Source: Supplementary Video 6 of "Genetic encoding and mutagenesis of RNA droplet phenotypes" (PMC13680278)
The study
There are no cells here. T7 RNA polymerase transcribes a DNA template in a sealed chamber at 37 °C; each RNA folds into a four-armed nanostar, and nanostars stick together through kissing loops to form droplets. The authors compare droplets made from the original template (WT) with droplets made from a pool of templates altered by PCR (Mut).

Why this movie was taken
It follows a single Mut droplet over many hours, with positions tracked. Confocal time series; the RNA carries a malachite green aptamer bound to its dye (red, excited at 640 nm), so red shows RNA-rich material. A dark RNA-poor hole inside a droplet is called a vacuole. Overlaid dots mark the droplet's geometric centre (blue) and the vacuole centre (red); the trails behind them are colour-coded by time. The printed clock runs from 0.67 to 18.34 h, about 20 min per frame; its zero is 9.67 h after transcription began. Scale bar 20 µm.

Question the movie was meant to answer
How do the positions of the droplet centre and the vacuole centre change over time, and is there any relation between them?

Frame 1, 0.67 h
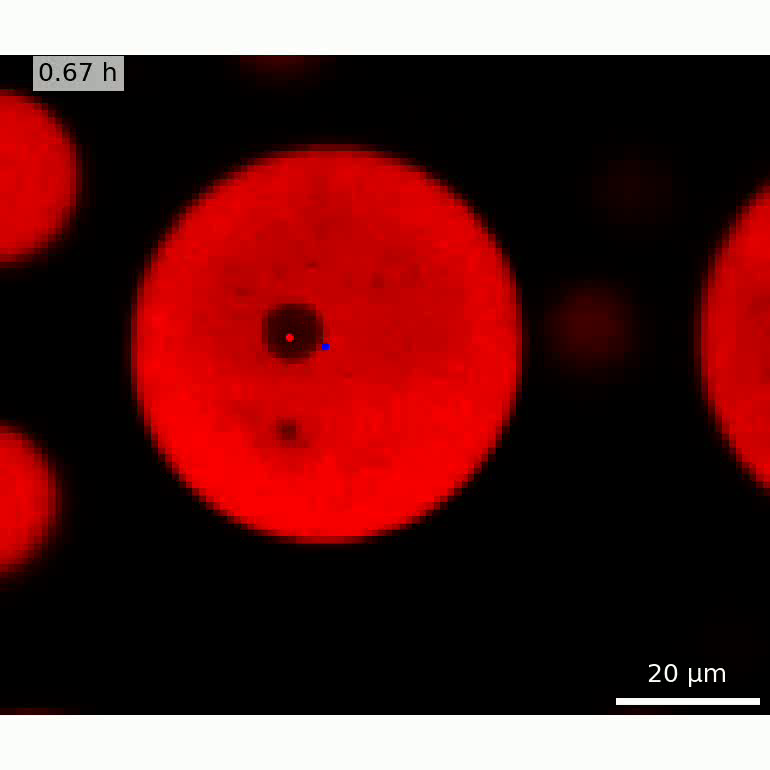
This is a condensate built by transcription alone. T7 RNA polymerase copies DNA templates into RNAs that fold into four-armed nanostars, and kissing loops at the arm tips bind one another reversibly, so the RNA separates into a dense liquid that can flow, fuse and round up. The templates here are the PCR-altered pool, so some transcripts may fold or pair imperfectly and weaken or alter the network; that is a possibility this frame cannot test. The movie asks whether an RNA-poor vacuole inside the droplet moves independently of it, or whether the two positions are linked.

About 10.3 h after transcription began, the droplet is already large, roughly 55 µm across, and its nearly circular outline fits a liquid shaped by surface tension. The malachite green aptamer signal fills it, somewhat weaker in the interior than toward the lower periphery, which could reflect uneven RNA density or optical attenuation. One round vacuole, about 8 µm wide, excludes most of the RNA and sits about 5 µm off the droplet's centre. A smaller, blurred RNA-poor spot and faint specks suggest further vacuoles, small or out of focus. Neighbouring droplets remain separate. With no trails yet, this frame gives the starting offset but no motion.

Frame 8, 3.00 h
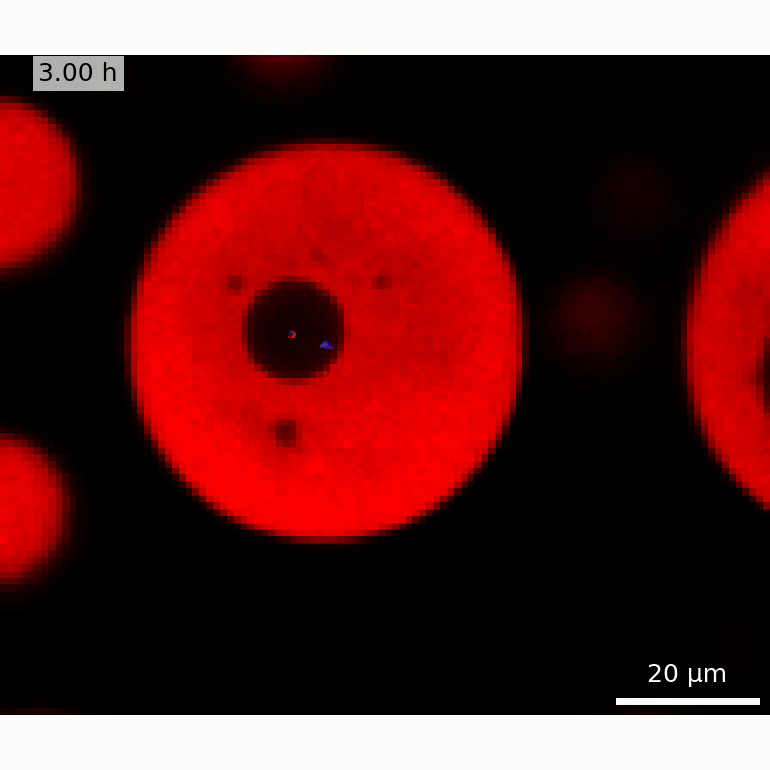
The vacuole is swelling as RNA-poor liquid collects inside it, while the droplet around it stays nearly the same size. Its diameter rises steadily from about 8 to 13–14 µm, roughly a fivefold volume gain if it is spherical, while the droplet widens by about 0.5 µm. Its rim also sharpens, so the section probably cuts it nearer its middle as it grows, which would exaggerate the gain somewhat. It stays round and expands in all directions, as expected if interfacial tension shapes a cavity in a yielding liquid.

No vacuole merger is visible, and the small vacuoles persist, two of them becoming clearer, so this growth does not come from obviously consuming them. Solvent and poorly binding RNA may be leaving the dense network as it rearranges, or solutes inside may draw in water; the signal cannot separate these. The neighbouring droplet also shows an RNA-poor region, so this one is probably not unique.

Both centres shift by well under 1 µm and their offset stays near 5 µm: the vacuole grows in place, too little motion yet to test coupling.

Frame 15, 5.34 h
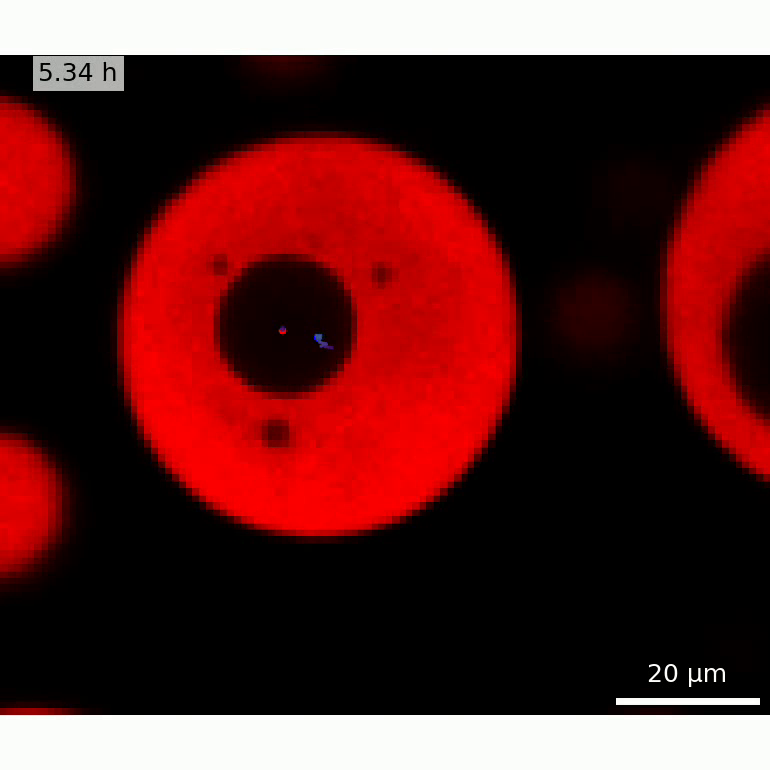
The vacuole keeps filling, and its swelling now pushes the surrounding RNA liquid aside. Its diameter rises steadily from about 14 to 19 µm, nearly tripling its volume if spherical. The three small vacuoles act as passive tracers: each moves roughly 1–2 µm farther from the large vacuole's centre without merging, so the dense phase is yielding and flowing outward.

The droplet widens by less than 1 µm, but that is enough to hold the added vacuole volume, because the droplet is so much larger. Near-constant droplet size therefore cannot rule out water entering from outside. The small vacuoles' displacement suggests that much of the liquid comes from beyond them, not from nearby RNA; an osmotic pull by trapped solutes is one possible cause. In DNA nanostar droplets cut by an enzyme, vacuole radius also grows linearly while the droplet swells, attributed there to trapped DNA fragments [PMC10275875].

Both centres shift about 1–1.5 µm in the same direction, keeping their roughly 5 µm offset, so the vacuole is probably carried with its host. The large vacuolated neighbour slides about 7 µm on a different course while two smaller droplets shift less than 1 µm, so field drift accounts for little of this.

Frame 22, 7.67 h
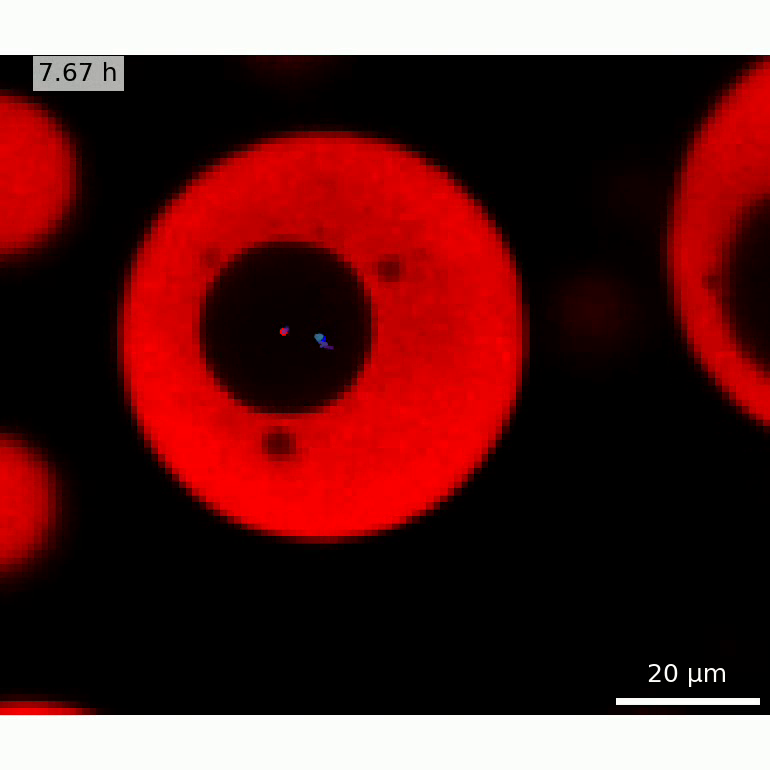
The vacuole doubles in volume again, its diameter rising steadily from about 19 to 24 µm. Its radius still grows at about 1 µm per hour, so volume gain is accelerating; that would fit liquid entering at a constant rate per unit of its growing surface.

The small vacuoles move another 1–2 µm from its centre, roughly what an incompressible liquid would do if pushed outward from inside. The droplet widens by about 1 µm, enough to account for the added volume, though only about a pixel. Together these favour water arriving from outside over local drainage of the RNA, perhaps drawn by trapped solutes.

Both centres stay within about 0.5 µm and remain 5 µm apart, so the vacuole swells without recentring and thins the nearest RNA wall from about 14 to 11 µm. The large neighbour meanwhile slides roughly 7 µm with its vacuole aboard. The tracked droplet does not follow, so this is not field drift: there, at least, host and vacuole appear to move together.

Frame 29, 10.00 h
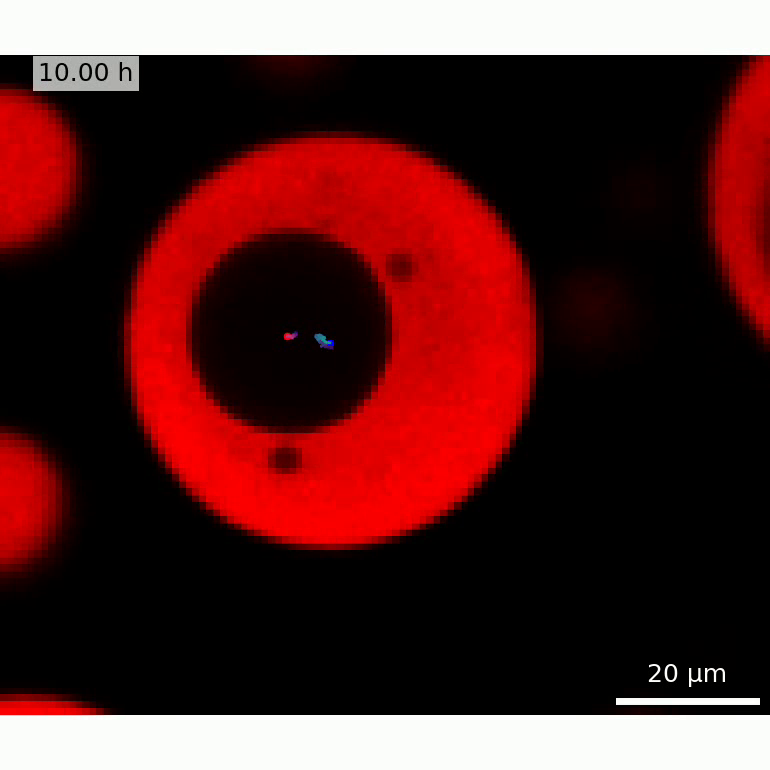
The vacuole keeps swelling, its diameter rising steadily from about 24 to 28 µm (volume up roughly 60% if spherical). Its radius grows at about 0.9 µm per hour, slightly slower than before. The droplet widens by nearly 1 µm, again about enough to hold the added volume, which still favours liquid entering from outside over drainage from the RNA.

Two small vacuoles are carried 1–1.5 µm farther from its centre, about what incompressible flow predicts. A third, beside the thinner wall, fades gradually; it may have left the focal plane, dissolved or joined the large vacuole, but no fusion is visible.

Both centres move the same way, mostly late, but the droplet's moves about 1.5 µm and the vacuole's about 1 µm, so their offset grows from about 5 to 6 µm. The droplet moves thick side first, roughly along the line from the vacuole through its own centre. The droplets behind stay put and the large vacuolated neighbour slides about 9 µm on a diverging course, so this is not shared drift. The nearest RNA wall thins from 11 to about 9 µm, yet stays continuous.

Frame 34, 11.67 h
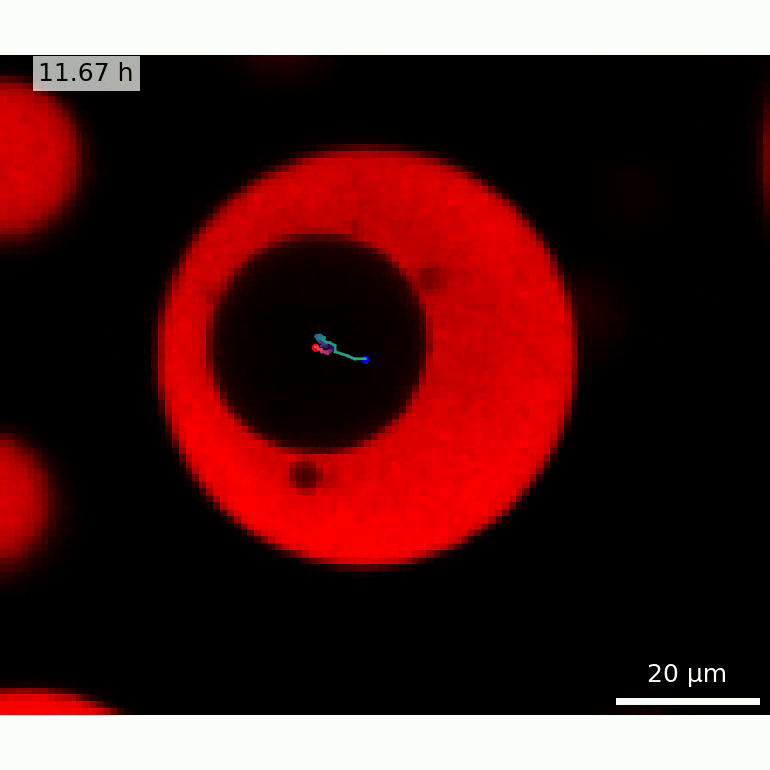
The whole droplet now travels and carries its vacuole with it, the clearest coupling so far. The droplet centre moves about 5.5 µm and the vacuole centre about 4 µm in nearly the same direction. The droplet heads almost exactly away from its vacuole, within about 10° of the line joining the two centres, so the thick side leads and the vacuole rides at the rear. The neighbour ahead slides at least 6 µm on a clearly different course while droplets behind barely follow, so uniform field drift cannot explain this; local flow, sliding or rolling on the chamber floor might.

The vacuole lags slightly, and its offset grows from about 6 to 7 µm. The two visible small vacuoles also slip 1–2 µm backward relative to the droplet centre, one on either side of the large vacuole. All the inclusions in this section thus fall behind together, which suggests internal flow or rolling more than a drift of the large vacuole alone. The nearest wall thins from about 9 to 7 µm but stays continuous.

Vacuole diameter rises from about 28 to 30 µm (volume up roughly 20–25%). Its radius now grows at about 0.6 µm per hour, so volume gain is no longer accelerating. The small vacuoles do not merge; one dims, probably leaving focus or shrinking.

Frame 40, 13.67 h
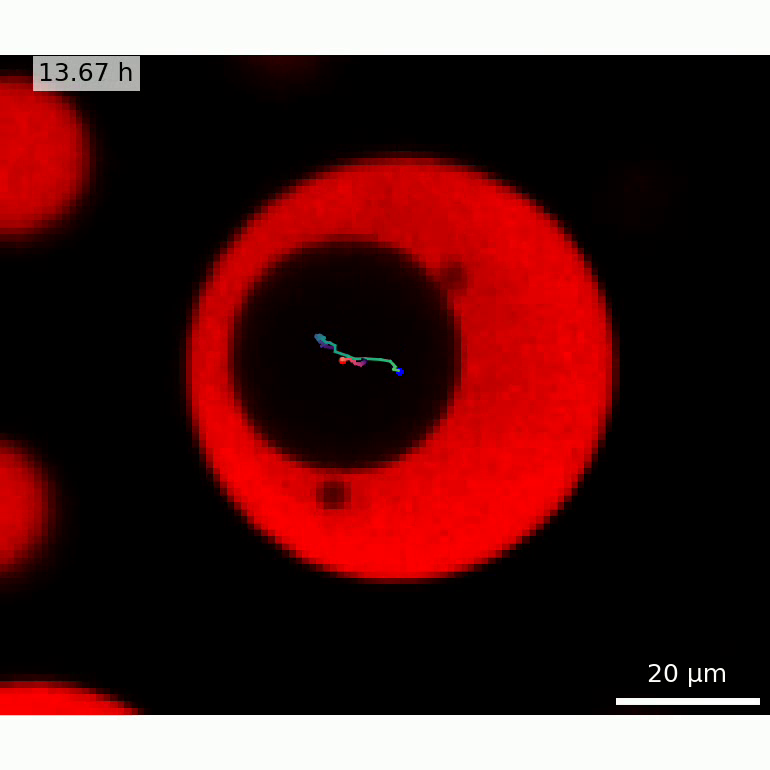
The droplet keeps carrying its vacuole along, still moving thick side first, and the vacuole drops a little further behind. The droplet centre moves about 5 µm and the vacuole about 4 µm in nearly the same direction, mostly in the first 40 min before slowing. Droplets behind barely follow, again arguing against uniform drift. The offset grows from about 7 to 8 µm, and about four fifths of that comes during the fast 40 min, so here lagging goes with travel.

During the fast phase, the droplet runs over a faint out-of-focus body beside its leading edge. Its outline juts toward the body in a blunt corner, and the section lengthens by 2–3% along the travel direction before rounding up. The droplet may have absorbed a small neighbour, which would also pull its geometric centre forward, though no fusion neck is visible.

Vacuole diameter rises from about 30 to 32 µm, with radial growth slowing to about 0.4–0.5 µm per hour. The droplet widens by about 1 µm, now about twice what the measured vacuole gain needs. The nearest wall thins from about 7 to 6 µm without breaking. Both small vacuoles persist, pushed outward and about 1 µm further back, but unmerged.

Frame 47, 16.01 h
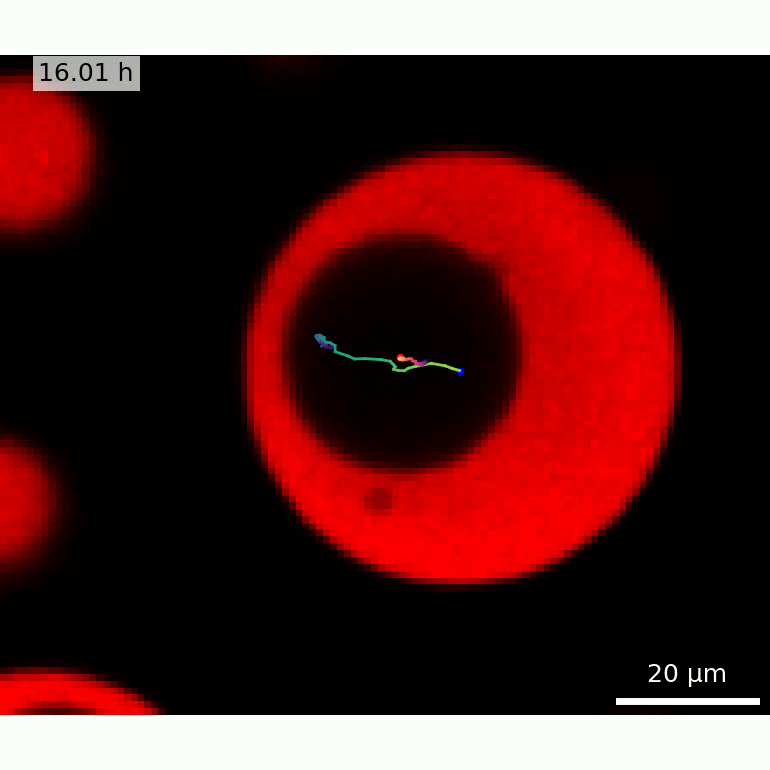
The droplet travels again and its vacuole rides along, the strongest case yet for coupled motion. The droplet centre moves about 8.5 µm and the vacuole about 8 µm in nearly the same direction, roughly half of it between 14.67 and 15.34 h, still within about 15° of straight away from the vacuole. The droplets behind shift only about 1 µm, so local flow, sliding or rolling is likelier than field drift.

The vacuole's trail appears to be drawn relative to the droplet: its starting end travels with the droplet centre, about 5 µm away. It thus shows only slow internal displacement, about 3 µm over the movie. The offset creeps from about 8 to 8.5 µm without jumping during the fast travel.

The vacuole's section widens by only about 1 µm, all of it by about 15 h, but this need not mean that swelling stalls. The vacuole's edge becomes markedly softer while the droplet's rim stays sharp, so its widest part is probably leaving the section; the droplet itself keeps widening. Both small vacuoles slip nearly 2 µm backward relative to the droplet centre and dim. Together these fit a droplet that rolls as it advances, although internal flow could do the same. The fading small vacuole beside the large one may be leaving focus or merging. The thinnest wall in the section, about 5 µm, stays intact.

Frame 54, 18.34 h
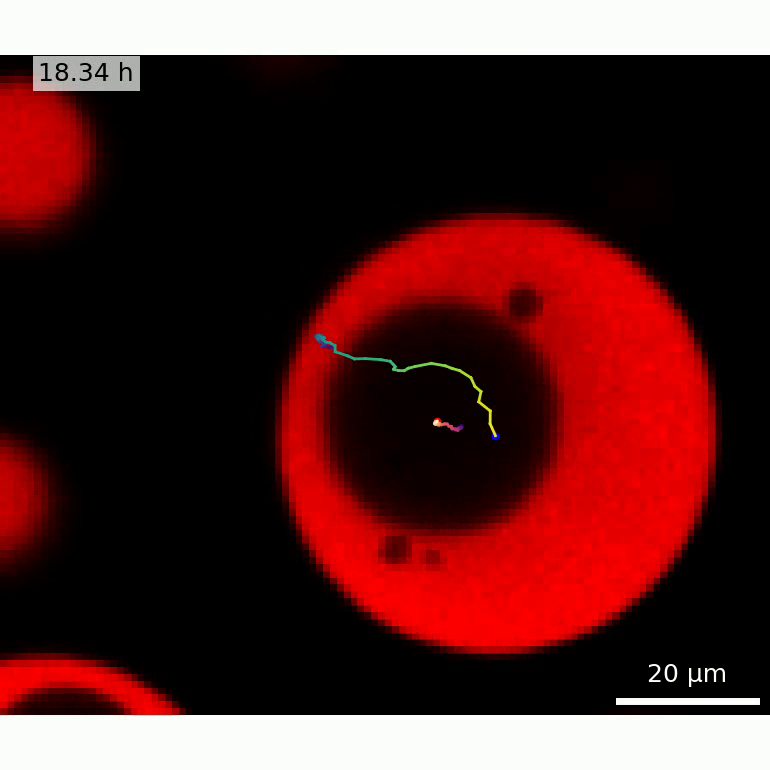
The droplet changes course, and its vacuole turns with it. Both centres travel about 10 µm along nearly the same path, while their separation stays near 8.5 µm with almost unchanged orientation. The droplet therefore no longer heads straight away from its vacuole but about 45° to that line, so vacuole position alone does not steer it here. Over the movie the droplet shifts about 27 µm, whereas the vacuole moves only about 3 µm within it: host motion carries the vacuole, and slow internal displacement sets the offset. The neighbours move little or in another direction, so uniform drift still fails.

The large vacuole's section narrows slightly and the nearest wall thickens from about 5 to 6 µm, but its edge keeps softening while the droplet's rim stays sharp. It is probably moving out of the section, so the frames cannot tell whether swelling has stopped. The droplet still widens by about 1 µm.

One small vacuole emerges beside the large vacuole's shoulder and two others sharpen, so the earlier fading there more likely reflected focus or rotation than merging. They again slip 2–3 µm backward relative to the droplet centre. Small vacuoles coming into focus while the large one leaves it supports rolling, which would shift the large vacuole mainly up or down and leave its place in the section almost unchanged.

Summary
Transcribed RNA nanostars, joined by reversible kissing loops, form a dense liquid; in this Mut droplet, RNA-poor liquid collects in one off-centre vacuole. From 0.67 to about 10 h on the clock (10.3 to 20 h after transcription began), the droplet barely moves while the vacuole swells from about 8 to 28 µm. Its section reaches about 33 µm by 15 h and then levels off, but its edge blurs while the droplet's rim stays sharp. The vacuole is therefore probably leaving the section, and its growth need not have stopped. Small vacuoles are pushed outward without visible merging, so the surrounding RNA yields and flows. The droplet widens from about 55 to 61 µm, and its thinnest wall narrows from about 18 to 5 µm without opening. From about 10 h the droplet travels, changes course after about 16 h, and ends about 27 µm from its start with the vacuole still inside.

Until 10 h the droplet gains about the volume its vacuole does. In the companion movies over the same hours, WT droplets show no vacuoles and do not widen, and Mut droplets without vacuoles do not either. Swelling thus goes with vacuoles and the altered templates, and fluid entry from outside is likely. Its driving force is not shown: trapped solutes drive swelling in enzyme-cut DNA droplets [PMC10275875], and the authors' model has the droplet's WT and Mut composition shifting.

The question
The two centres move together. Both shift only 1–2 µm until about 10 h, then travel along similar paths, including the turn after 16 h. Their separation stays near 5 µm until 7.67 h, grows to about 8.5 µm by 16 h, then holds. Its direction changes by less than 10°, so the vacuole moves outward along nearly one line. Its trail looks short because it appears to be drawn relative to the droplet.

There is also a directional relation: from 10 to 16 h the droplet's net travel points within about 3° of straight away from its vacuole, thick side first. After 16 h it runs about 45° off that line, with the separation unchanged. The movie answers the coupling clearly for this droplet (10.00, 13.67 and 18.34 h), but the cause only partly. Shared drift is excluded, because neighbours stay put or take other courses. Most WT droplets in the companion movie move only about 1 µm over these hours, while some Mut droplets go tens of micrometres, partly by fusing.

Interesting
1. The droplet probably rolls. From about 10 h, small vacuoles on both sides of the large one slip backward together; later they come into focus as the large one blurs. In the companion movie the same vacuole's section then shrinks and slides toward the droplet's centre within about 5 h. In DNA droplets vacuoles are less dense than the liquid and rise [PMC10275875], so a rising rear vacuole might turn the droplet away from it. Confidence is moderate for rolling, low for buoyancy. Test with z-stacks, embedded beads and an inverted chamber.

2. After 10 h the droplet gains about three times the volume measured for its vacuole. The section probably underestimates the vacuole as it leaves the plane; in the companion movie it later re-expands to about 39 µm. Absorbing a small neighbour near 12 h, or hidden vacuoles, could add to the gap. Confidence is moderate. Test with z-stacks and calibrated RNA density.

3. One vacuole dominates while small ones persist at about 3–5 µm, which argues against simple ripening at their expense. The large vacuole may hold more osmotically active solute, or the small ones may lack it. Persistence is fairly certain; the cause is a guess. Test with labelled template or polymerase, and osmotic shifts.

